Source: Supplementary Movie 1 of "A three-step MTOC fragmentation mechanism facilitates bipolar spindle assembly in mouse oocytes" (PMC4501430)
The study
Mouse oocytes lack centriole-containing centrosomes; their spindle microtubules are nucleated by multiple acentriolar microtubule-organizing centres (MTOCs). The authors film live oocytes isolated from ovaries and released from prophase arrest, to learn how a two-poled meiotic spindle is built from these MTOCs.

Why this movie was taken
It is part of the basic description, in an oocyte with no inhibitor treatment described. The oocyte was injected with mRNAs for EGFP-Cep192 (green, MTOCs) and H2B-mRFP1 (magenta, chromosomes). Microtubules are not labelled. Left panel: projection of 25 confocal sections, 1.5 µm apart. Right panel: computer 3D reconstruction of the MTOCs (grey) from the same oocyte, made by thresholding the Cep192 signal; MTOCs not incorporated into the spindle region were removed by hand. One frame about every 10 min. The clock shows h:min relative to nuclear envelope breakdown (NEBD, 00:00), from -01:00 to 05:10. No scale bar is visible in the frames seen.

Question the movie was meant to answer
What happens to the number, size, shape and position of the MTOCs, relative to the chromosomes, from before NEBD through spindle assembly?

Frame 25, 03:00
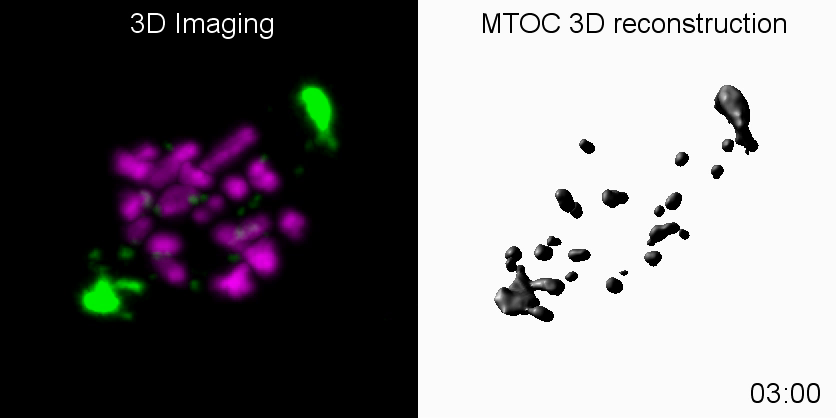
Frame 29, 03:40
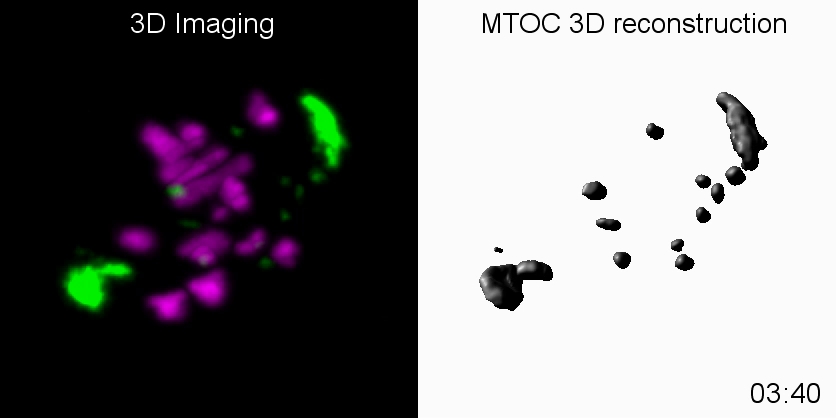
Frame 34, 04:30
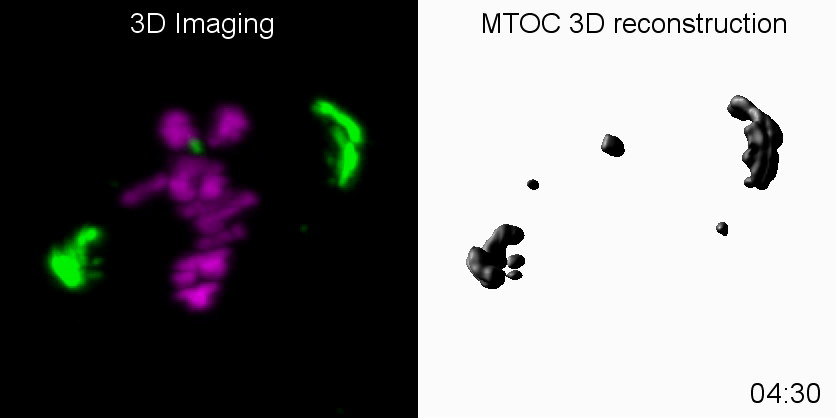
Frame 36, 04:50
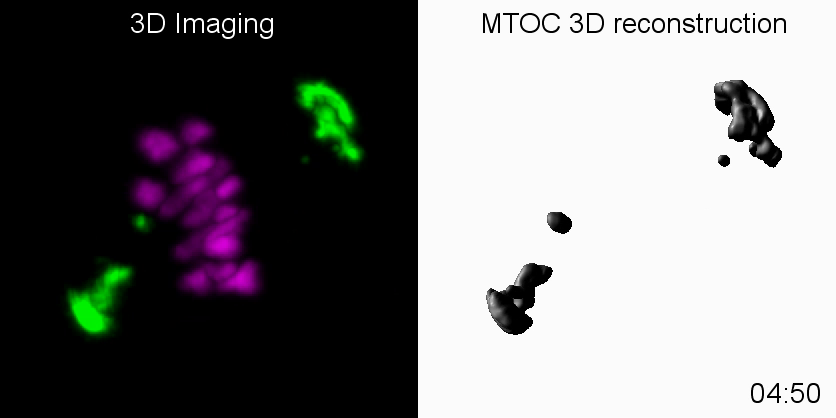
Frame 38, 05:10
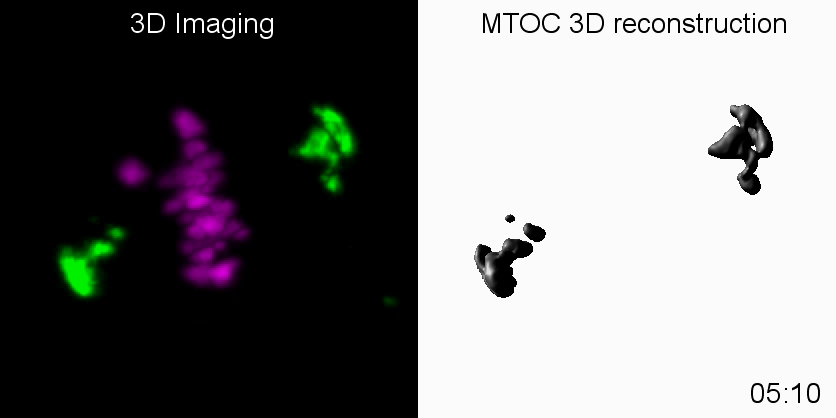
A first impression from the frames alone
Plate defects cluster around the last large MTOC left among the chromosomes. Seen: one similar-sized Cep192 body stays with the chromosomes from about 03:20 into the last half hour. The rounded, unaligned bivalents (04:20 to 04:50) and the thin rod extending poleward at 04:30 are on the same side of the plate as this body, while the opposite plate edge is comparatively orderly. One bivalent on that side is still off the plate at 05:10. Inference: an ectopic microtubule source may supply wrong or unstable attachments to nearby kinetochores, or unattached bivalents may hold the MTOC back. Which is cause and which is effect is not resolved. A link between incomplete MTOC sorting and late alignment would matter for aneuploidy.

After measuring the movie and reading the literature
Leftover spindle organizer beside late-aligning chromosomes, link unproven
In one mouse egg, a leftover microtubule-organizing body stays on one side of the nearly finished chromosome row for over an hour, but only in the last five of those eleven frames are the out-of-line chromosomes mostly on its side, and one film cannot tell a link from chance.

The tests this claim most needs, many oocytes, true 3D distances and labelled kinetochores, cannot be run here. What follows is one oocyte and one MTOC.

As a mouse oocyte builds its first meiotic spindle, scattered MTOCs are sorted to two poles while bivalents line up between them. The first reader saw the last sizeable MTOC beside the untidy edge of the plate and suspected a link.

The MTOC is real: in 11 of 11 frames from 03:20 to 05:00 a Cep192 body of nearly constant signal lies on one half of the plate, and the 3D reconstruction shows it too. Two rounded bivalents flank it at 04:20-04:30, and one bivalent is still off the plate at 05:10.

Are the untidy bivalents on its side? Late, yes, modestly. In 5 of 5 frames from 04:20 to 05:00 its half holds more off-plate chromatin, in 3 to 5 of 5 when thresholds and plate model are varied; a mirrored position for the body is farther from that chromatin in 4 of 5. Earlier, no. In the six frames from 03:20 to 04:10, with the same body in place, the bias is absent or reversed, and the mirrored position is nearer every time (0 of 6). Blob-by-blob tests find no significant clustering, but only 7-14 blobs of 20 expected bivalents separate in projection.

The body also moves. It appears to cross the equator and return, then heads poleward; by 05:10 it is no longer separate near the plate, and fragments lie by the left pole. The bias persists in that last frame. A bivalent remains off the plate, so departure did not promptly cure it, but one frame is little follow-up.

The simplest account is overlap of two ordinary late events. The authors plot a slow decline of MTOC number in 22 oocytes, and others describe sorting as long and progressive in controls. A common cause is also possible: wrong attachments favour the outer equator even in normal oocytes. That the MTOC disturbs its neighbours, or is held by them, is untested.

The source links blocked MTOC fragmentation to delayed congression across the whole oocyte, not locally, and its figure of this oocyte skips from 2:40 to 5:10. Of three other movies opened, none can test the idea. The nearest paper relates the speed of spindle assembly and sorting to alignment, without local distances. What remains new is a brief co-location in one oocyte.

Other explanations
(a) The MTOC causes local wrong or unstable attachments (about 10%). For: the late same-side bias in 5 of 5 frames; body beside the off-plate bivalent at 04:50-05:00. Against: no bias in the preceding 6 frames; rod 0.27 L away; the bivalent is still off the plate at 05:10 after the body has left, though only one frame follows. Kinetochores and microtubules unlabelled.

(b) Unaligned bivalents hold the MTOC back (about 8%). For: the body leaves for the pole as the plate tightens. Against: it leaves while one bivalent is still off the plate. Both changes simply follow time.

(c) Common cause (about 15%): one side of the spindle, or its rim, matures late, delaying both sorting and biorientation. For: the bias outlasts the body at 05:10 (13/2%); merotely is favoured in the outer equator in PMC12457643. Against: the other half was the more disordered at 03:40-04:10.

(d) Projection or rotation (about 7%): adjacency in 2D is not adjacency in depth; the rod may be a stretched bivalent seen side-on. For: 37.5 µm of depth is collapsed, and red under the body falls from 60-130 (frames 27-32) to 19-23 at 04:20-04:30. Against: position along the axis is largely unaffected by rolling, though which half is 'upper' is not.

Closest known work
NEAREST: PMC5797964 (opened). It measures aMTOC positions along the spindle, finds sorting long and progressive in controls, and relates spindle assembly to alignment: HSET overexpression speeds sorting and 40% of oocytes have unaligned chromosomes, versus none in controls. Differs: whole-oocyte, opposite direction (early sorting), no single MTOC-to-bivalent distance in the passages read.

PMC4501430 (source, opened): same oocyte; late merging and a global fragmentation-congression link, not a local one.

PMC12457643 (opened): CEP192 and H2B imaging in Kif11-haploinsufficient oocytes; poor bipolar MTOC distribution accompanies unstretched outer bivalents; merotely favours the outer equator even in controls. Supports a common cause.

PMC6168266 (opened): Plk4 overexpression, chromosome breaks. PMC7253481 (opened): kinetochores needed for bipolarization. PMC6063951 (opened): pole MTOC asymmetry. None tests this in the passages read. PMC3010075 (HURP and MTOC sorting) could not be opened.

LEFT AS NEW: only a local co-location of one late MTOC and a few late bivalents, in one oocyte and five frames.

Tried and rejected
Rejected: my earlier reading that the two halves are at parity from 04:20 to 04:50. The bias is small but in the same direction in 5 of 5 frames and robust in 3-5 of 5 over 12 settings. Rejected: that it is a bias throughout the body's stay (frames 27-32). Threshold artefact: total red falls by about half from 03:00 to 05:10, but a per-frame relative threshold gives nearly the same result as the fixed one. Plate tilt: fitted-line and median models differ in size, not late direction. Two bodies exchanged at 04:20: the integrated signal favours one body, but with a 47-px second body nearby at 04:10, an exchange is not excluded. Saturation: the body peaks at 129-201, below the poles at about 244. Blob shuffle: underpowered. Other movies: unusable.

